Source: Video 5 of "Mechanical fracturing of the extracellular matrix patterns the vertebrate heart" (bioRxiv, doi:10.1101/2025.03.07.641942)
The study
The authors image living zebrafish embryos to ask how the cardiac extracellular matrix (cECM, or cardiac jelly), a hyaluronic acid-rich layer between the outer muscle layer (myocardium) and the inner lining (endocardium), is organised as the heart develops, and what controls this.

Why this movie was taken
To see the cECM in beating hearts at early stages, which lie too deep to image well in whole embryos. For these stages the authors remove the anterior region of the embryo (body explant) and let it recover for about an hour. No other treatment is stated for this movie. Left panel: 24 hours post-fertilisation (hpf), about when the heart starts to beat; right panel: 30 hpf. Cyan is ubb:HA-GFP, a ubiquitously expressed hyaluronic acid biosensor that labels the cECM; it can also give non-specific signal outside the heart. Myocardium and endocardium are not labelled here. Midsagittal views, acquired at 100 frames per second; playback speed is not stated and there is no clock. Scale bar 30 µm.

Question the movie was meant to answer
How is the cECM distributed around the heart at each of the two stages, and how does it look as the heart beats?

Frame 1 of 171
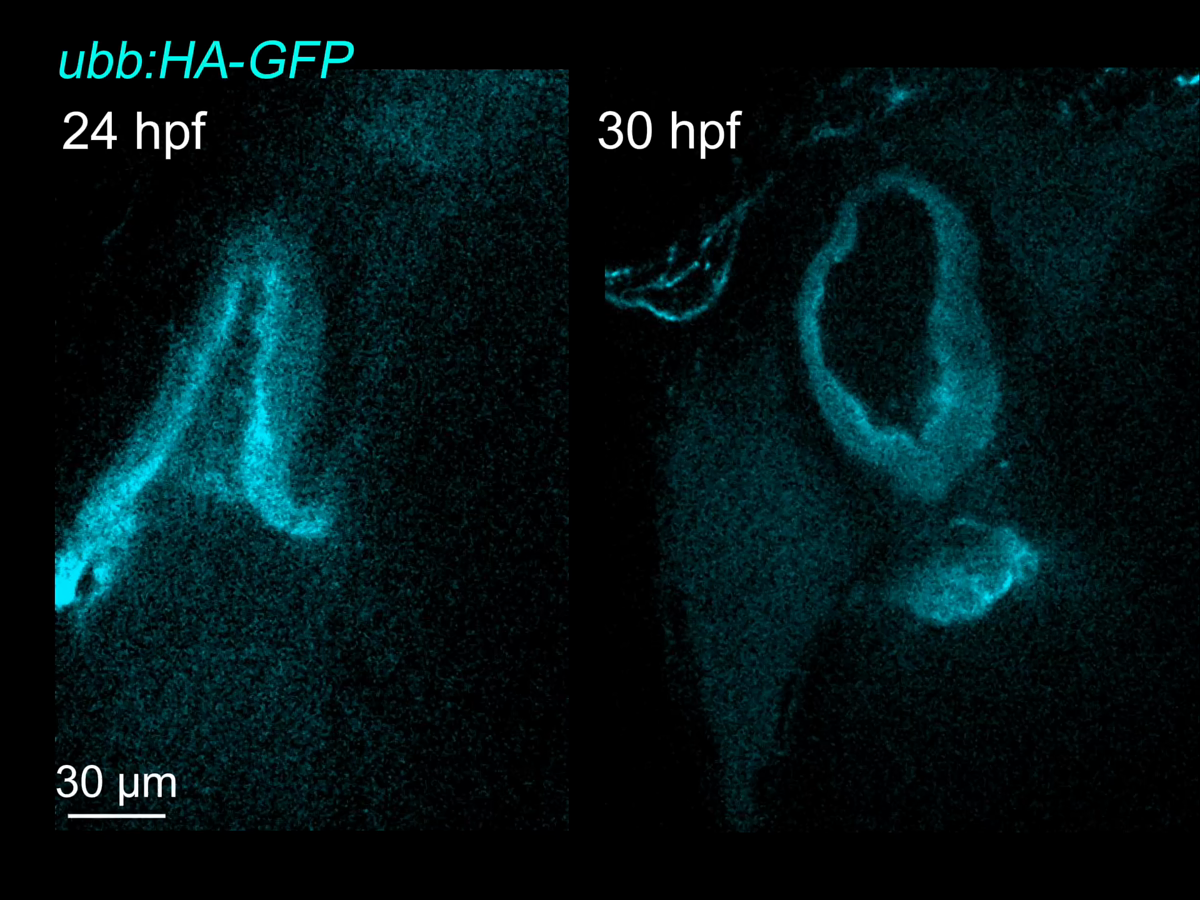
The embryonic heart is a tube of two cell layers, contractile myocardium outside and endocardium inside, separated by cardiac jelly. In vertebrate hearts this jelly is rich in hyaluronic acid (HA), a large, water-binding polysaccharide that swells the matrix into a soft, hydrated spacer. It can transmit myocardial squeeze to the endocardium and help close the lumen before valves exist. The HA-GFP sensor reports where HA lies; with neither cell layer labelled, both must be inferred from the borders of its signal. The movie asks how this matrix is distributed around the wall, and how it deforms with each beat, near beat onset and six hours later.

At 24 hpf the matrix lines both sides of a tapered tube as two bands that nearly meet at one end and diverge to a gap of roughly 25 µm at the other. Each band keeps a fairly even thickness along the tube, about 16 µm on one side and 23 µm on the other. The 30 hpf heart instead has a continuous but patchy sleeve around a wide, dark lumen, so it is probably caught relaxed and filled. The jelly is only about 3-6 µm thick over part of the far end, steps abruptly to a pad of about 10 µm, thins again to 7-8 µm along one wall, and reaches 20 µm or more along the other. The stepped inner edge presumably follows the endocardium. The separate patch beyond the ring could be another part of the heart or non-specific signal, as the strands outside probably are. One frame cannot yet show contraction.

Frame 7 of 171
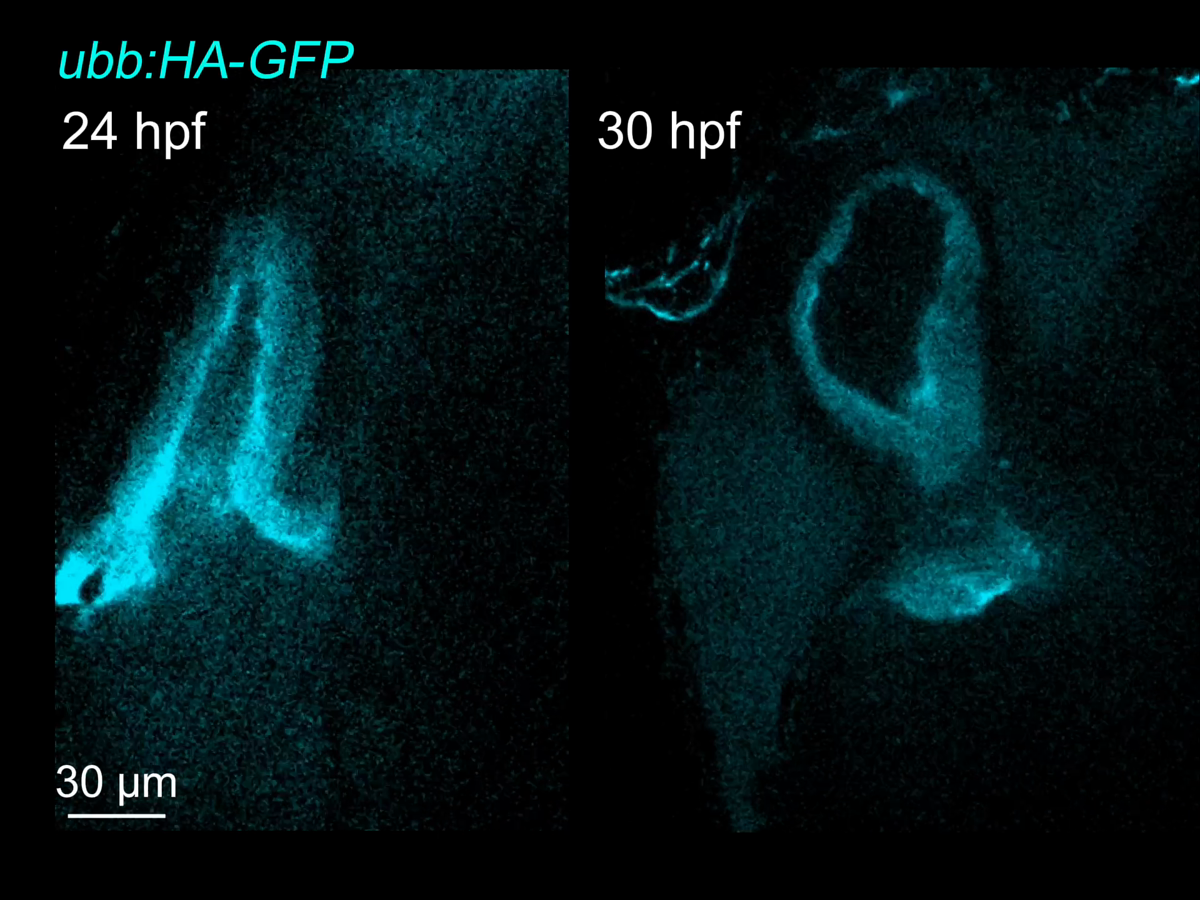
Both hearts now deform in a way that fits the start of a beat. At 24 hpf, the matrix at the wide end, beside the bright HA-rich corner, bulges inward while the opposite limb shifts toward it, so the space between them narrows; the tapered end changes much less. Myocardial contraction probably starts at this wide end, which would be the inflow if it follows the venous-to-arterial wave known in early zebrafish hearts. HA cannot be synthesised this fast, so the local thickening must be existing jelly squeezed, displaced or carried into the plane. The inner margin of each band also sharpens, perhaps as jelly packs against the endocardium.

At 30 hpf, the thick-walled end pulls inward by roughly 5 µm and the lumen shortens there, while the opposite end stays nearly fixed and the cavity remains open. The neighbouring patch flattens as the sleeve moves, making a cardiac origin more likely, though passive tugging is possible.

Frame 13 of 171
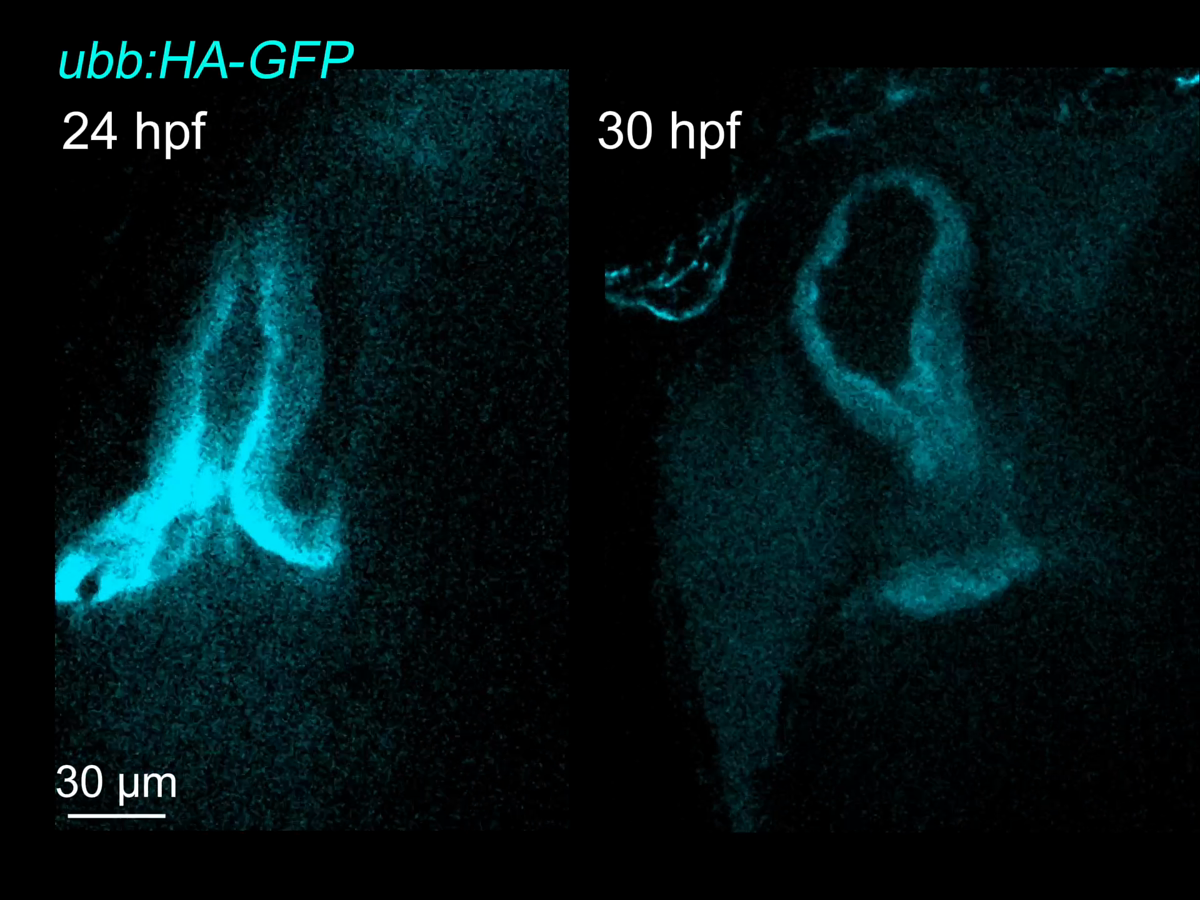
At 24 hpf, contraction at the wide end draws the opposing jelly bands together until they meet at a narrow waist, apparently closing the lumen there in this plane. Beyond the waist, the space between the bands widens from a slit into a spindle-shaped pocket. This fits luminal fluid being pushed toward the still-relaxed tapered end, and strengthens the idea of a wave starting at the wide end, although tissue shifting through the plane could contribute. The HA signal is densest at the waist, so the jelly probably acts as a deformable plug, letting a modest myocardial shortening close the tube without valves.

At 30 hpf, the lumen shortens by a further several micrometres and narrows as the thick wall moves inward, but it stays open. The matrix sleeve remains continuous, with its thick and thin sides preserved, so this asymmetry is not created by the beat. The neighbouring patch flattens further into a compact band in step with the chamber, again favouring a cardiac origin.

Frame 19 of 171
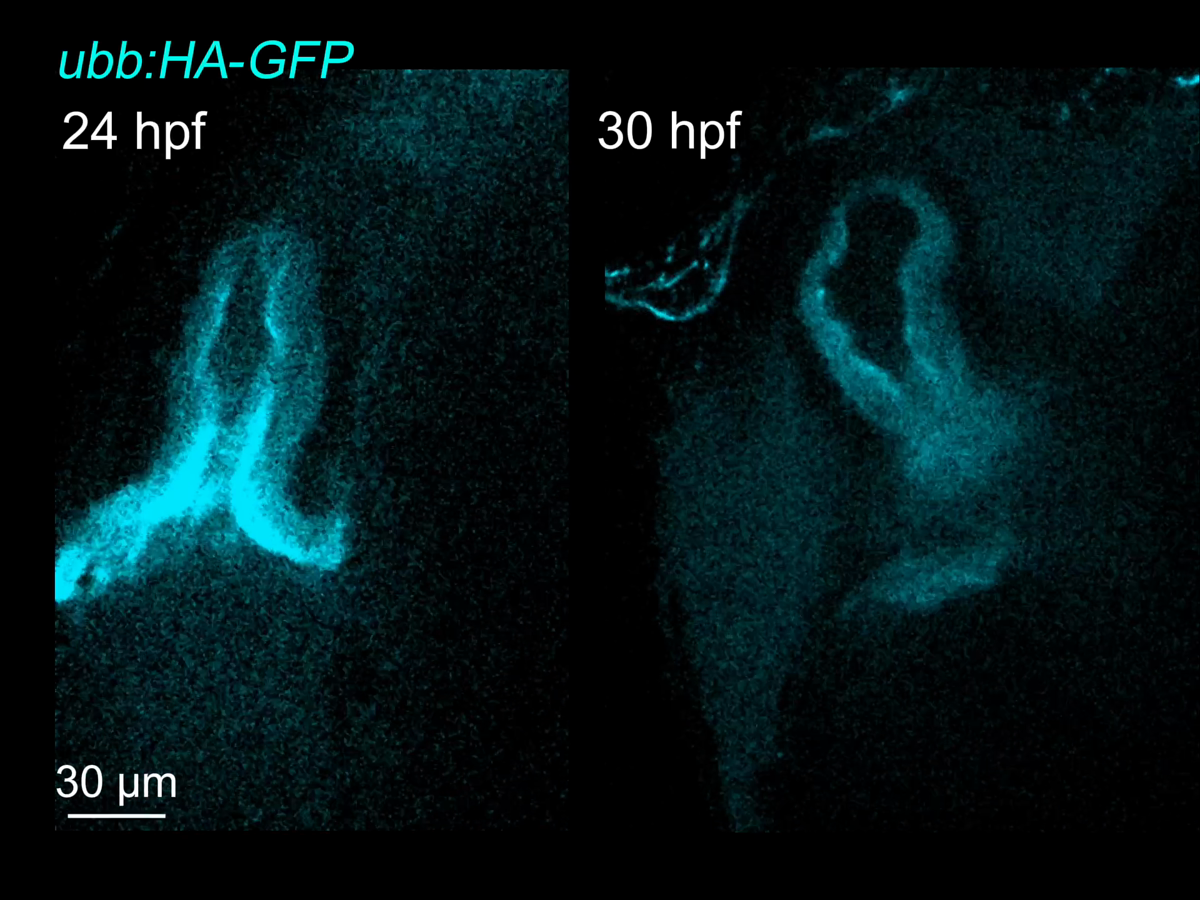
At 24 hpf, the contraction moves on toward the tapered end: the zone where the jelly bands meet lengthens and shifts roughly 15 to 20 µm in that direction. The pocket beyond it closes from the wide-end side, while its far part broadens beneath a rounded cap of matrix. This fits fluid being milked along the tube by a travelling wave, strengthening the peristaltic reading. A weaker seam remains between the bands, so closure may be incomplete, or the waist may already be loosening.

At 30 hpf, the chamber now shortens across its width too, with the lumen narrowing by about a third and the thick wall indenting. The thin wall's jelly visibly thickens, as expected if a nearly incompressible matrix is wrapped around a smaller perimeter, although a plane shift could add to this. HA signal also fans out at the thick-walled end, toward the fading neighbouring patch. That is probably matrix bunching or moving into the plane where the two regions may connect.

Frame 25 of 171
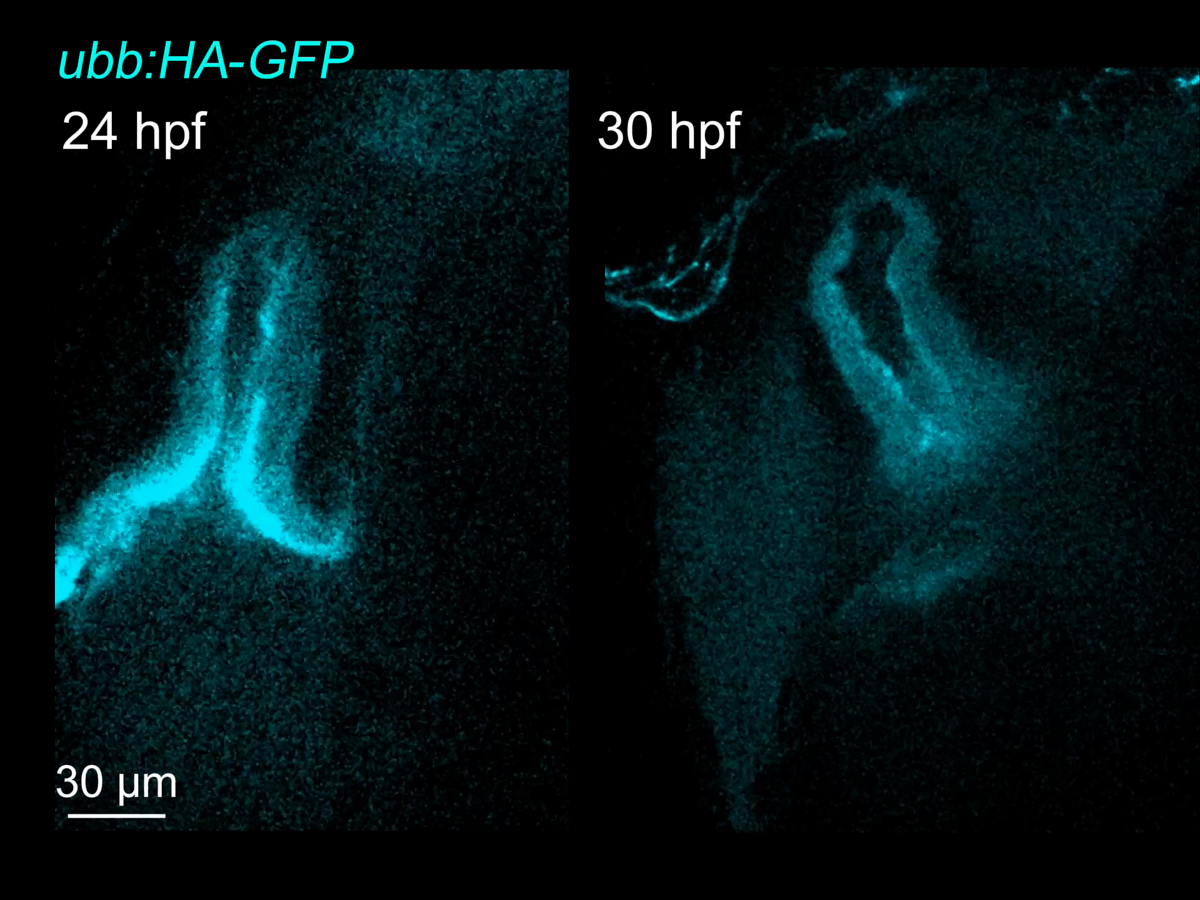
At 24 hpf, the contraction has probably passed the wide end, which starts to relax while the middle of the tube is squeezed. The jelly bands draw apart at the former waist, and a narrow dark gap replaces the hazy seam, favouring loosening over a closure that was never complete. The limb beside the HA-rich corner thins and smooths as its bunched matrix spreads back or leaves the plane. Beyond the waist, the spindle-shaped pocket narrows to a slit, as expected if fluid is pushed onward, though where it goes is not visible.

At 30 hpf, the chamber is still emptying. Its lumen loses about another third of its width, and the outer border of the matrix also moves inward, so the whole wall is shortening rather than the jelly simply swelling. The inner margins converge at the thick-walled end, where HA signal concentrates, probably as folded or packed jelly. Meanwhile the neighbouring patch dims and becomes more diffuse; if it is another chamber, it may be relaxing out of phase, but movement out of the plane is equally possible.

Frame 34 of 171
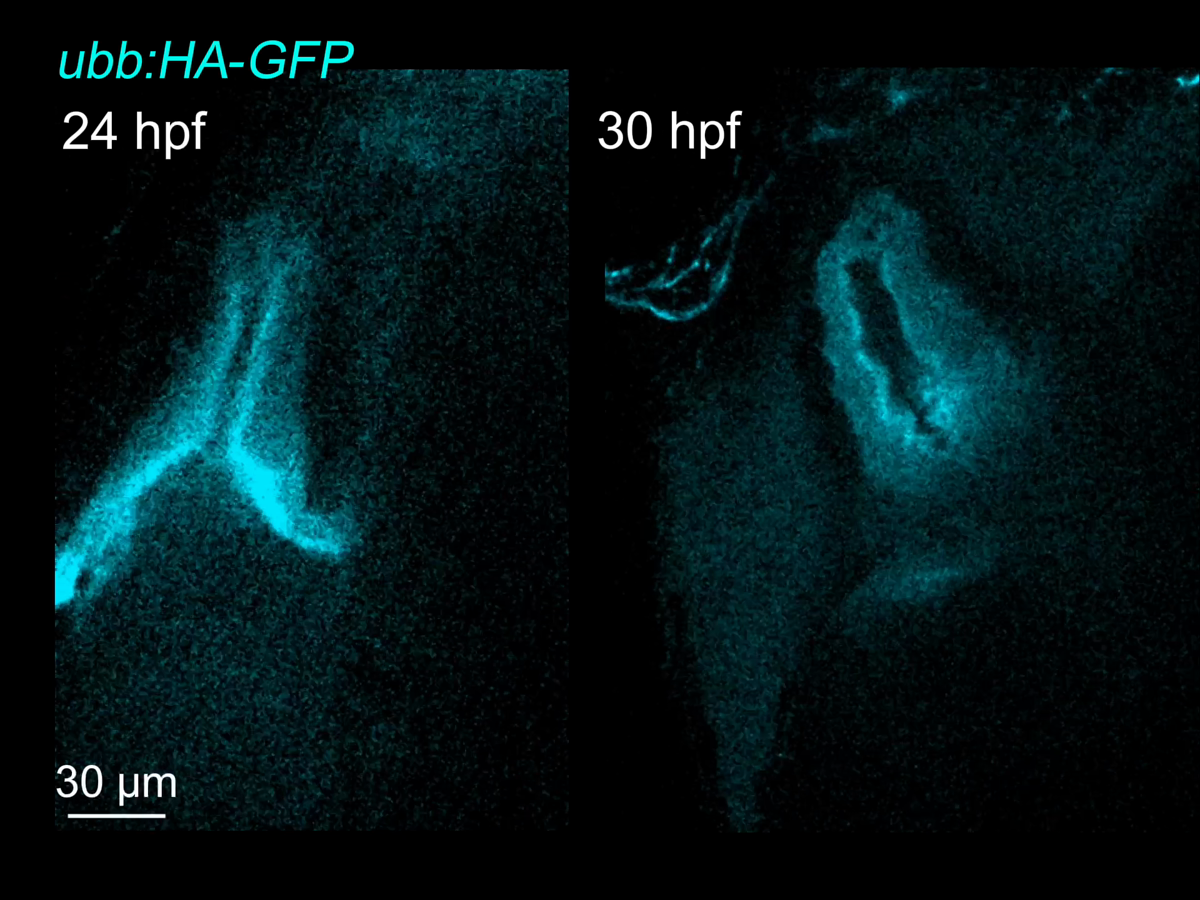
At 24 hpf, the squeeze has probably moved into the tapered end while the wide end recovers. The two limbs beside the former waist straighten and diverge from a higher point, reopening a funnel that may refill. Farther along the tube, the jelly bands draw together, and the slit between them narrows by roughly a third or more. Its far cap also narrows and fades. This relaxation behind and narrowing ahead strengthens the travelling-wave reading, although tissue leaving the plane could contribute to the fading.

At 30 hpf, late contraction now reaches the end opposite the thick-walled one. The lumen retreats there by about 15 µm and thickened matrix fills the space, as expected for jelly packed by a shrinking wall. Meanwhile a jagged cleft appears among the HA-rich folds at the thick-walled end, so this end is either starting to reopen or moving into the plane. The inner border becomes more crenellated, probably because the endocardium buckles as its perimeter shrinks.

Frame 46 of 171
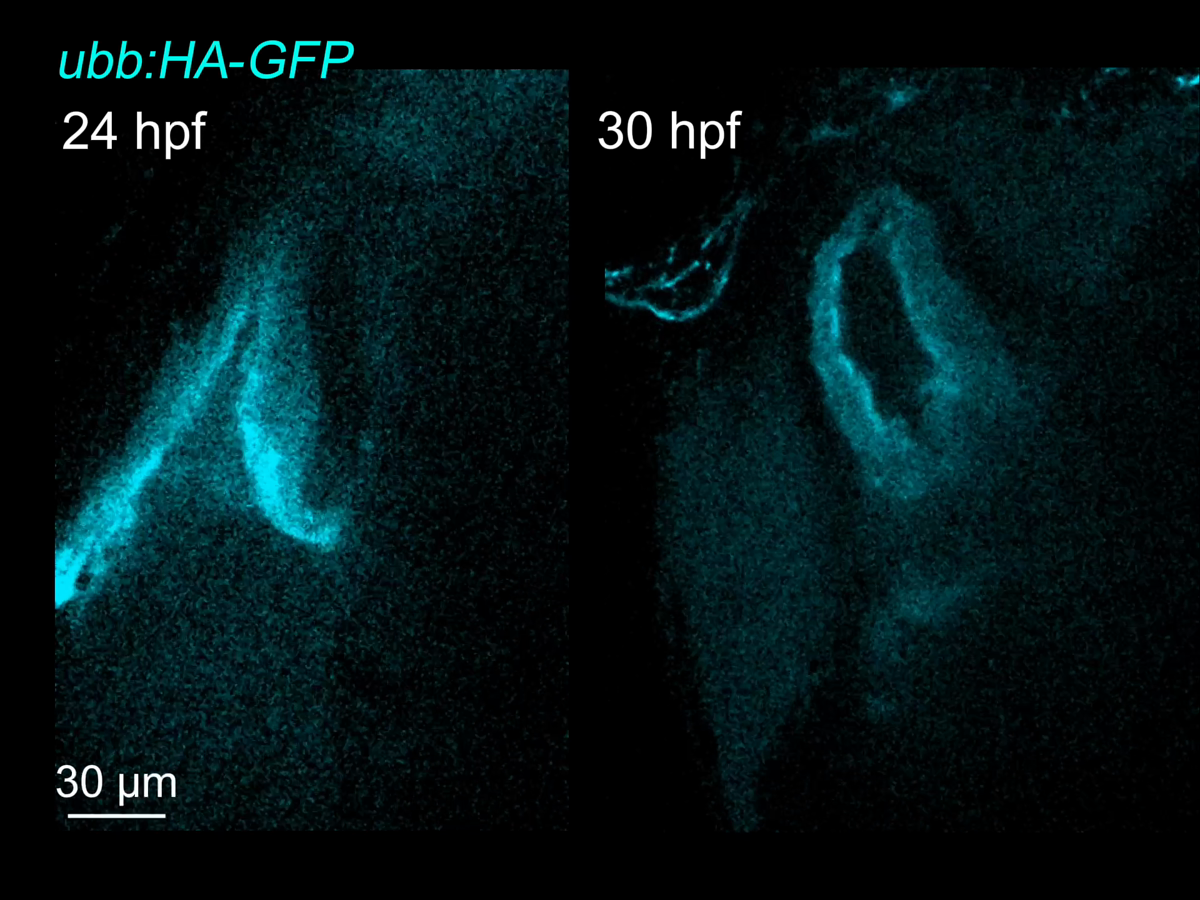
At 24 hpf, the wave has probably reached the tapered end while the tube behind it relaxes. The point where the jelly bands meet moves some 30 µm toward that end, so the former slit becomes a narrowing extension of the reopened funnel. Ahead of it, the bands draw into a single seam. This orderly shift strengthens the travelling-wave reading, although tissue tilting through the plane could also hide the far lumen. The limb opposite the HA-rich corner becomes almost straight, as expected if its wall is no longer shortening.

At 30 hpf, the chamber is relaxing and probably refilling: its lumen roughly doubles in width and its inner border smooths. The cleft at the thick-walled end broadens into an opening as its HA-rich folds spread, favouring real reopening over a plane shift alone. The jelly thins again along the expanding wall, consistent with reversible deformation rather than matrix loss; its own elasticity may aid recoil. The neighbouring patch bends into a hook, possibly as an adjacent chamber changes shape or is pulled.

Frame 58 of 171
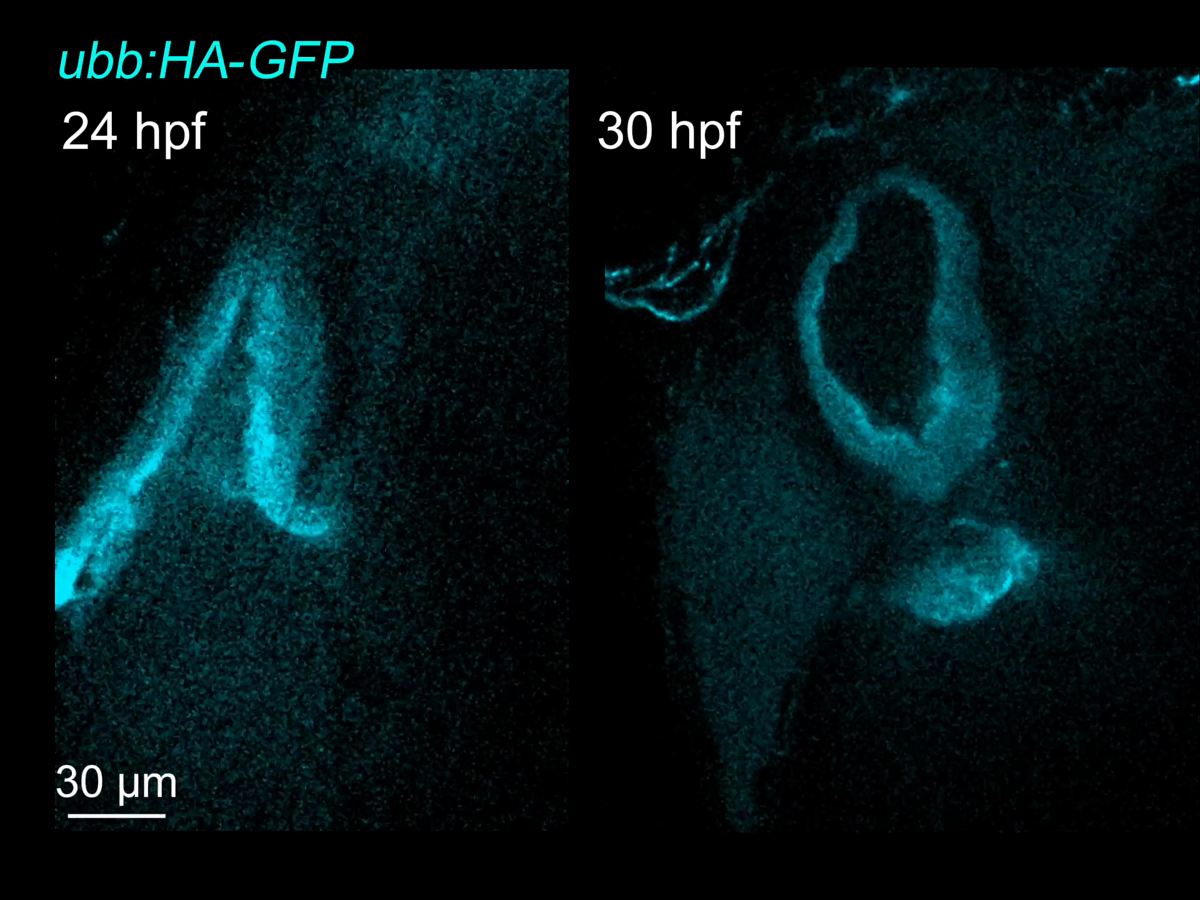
At 30 hpf, the chamber completes most of its relaxation and refills. Its lumen widens by about 10 µm and lengthens, with its far end pushing back by roughly 15 µm, while the outer border moves outward much less. The jelly along the thin wall thins from about 12 to 8-10 µm as the wall stretches but stays thick along the opposite wall. The asymmetry and the step near the far end are therefore present in both the squeezed and the filled chamber, and are probably built into the matrix rather than made by the contraction. The neighbouring patch brightens and condenses as this chamber fills, consistent with an adjoining chamber contracting out of phase, though a swing through the plane could produce it. The final change, in which the thick-walled end suddenly regains a crisp, rounded border and the patch its folds, is not physiology: the recording ends there and jumps back to its opening image, so how quickly the last filling happens is unknown.

At 24 hpf, the tube changes little and appears near rest. The slit reopens slightly toward the tapered end, and the limb beside the HA-rich corner straightens, suggesting late relaxation after the wave.

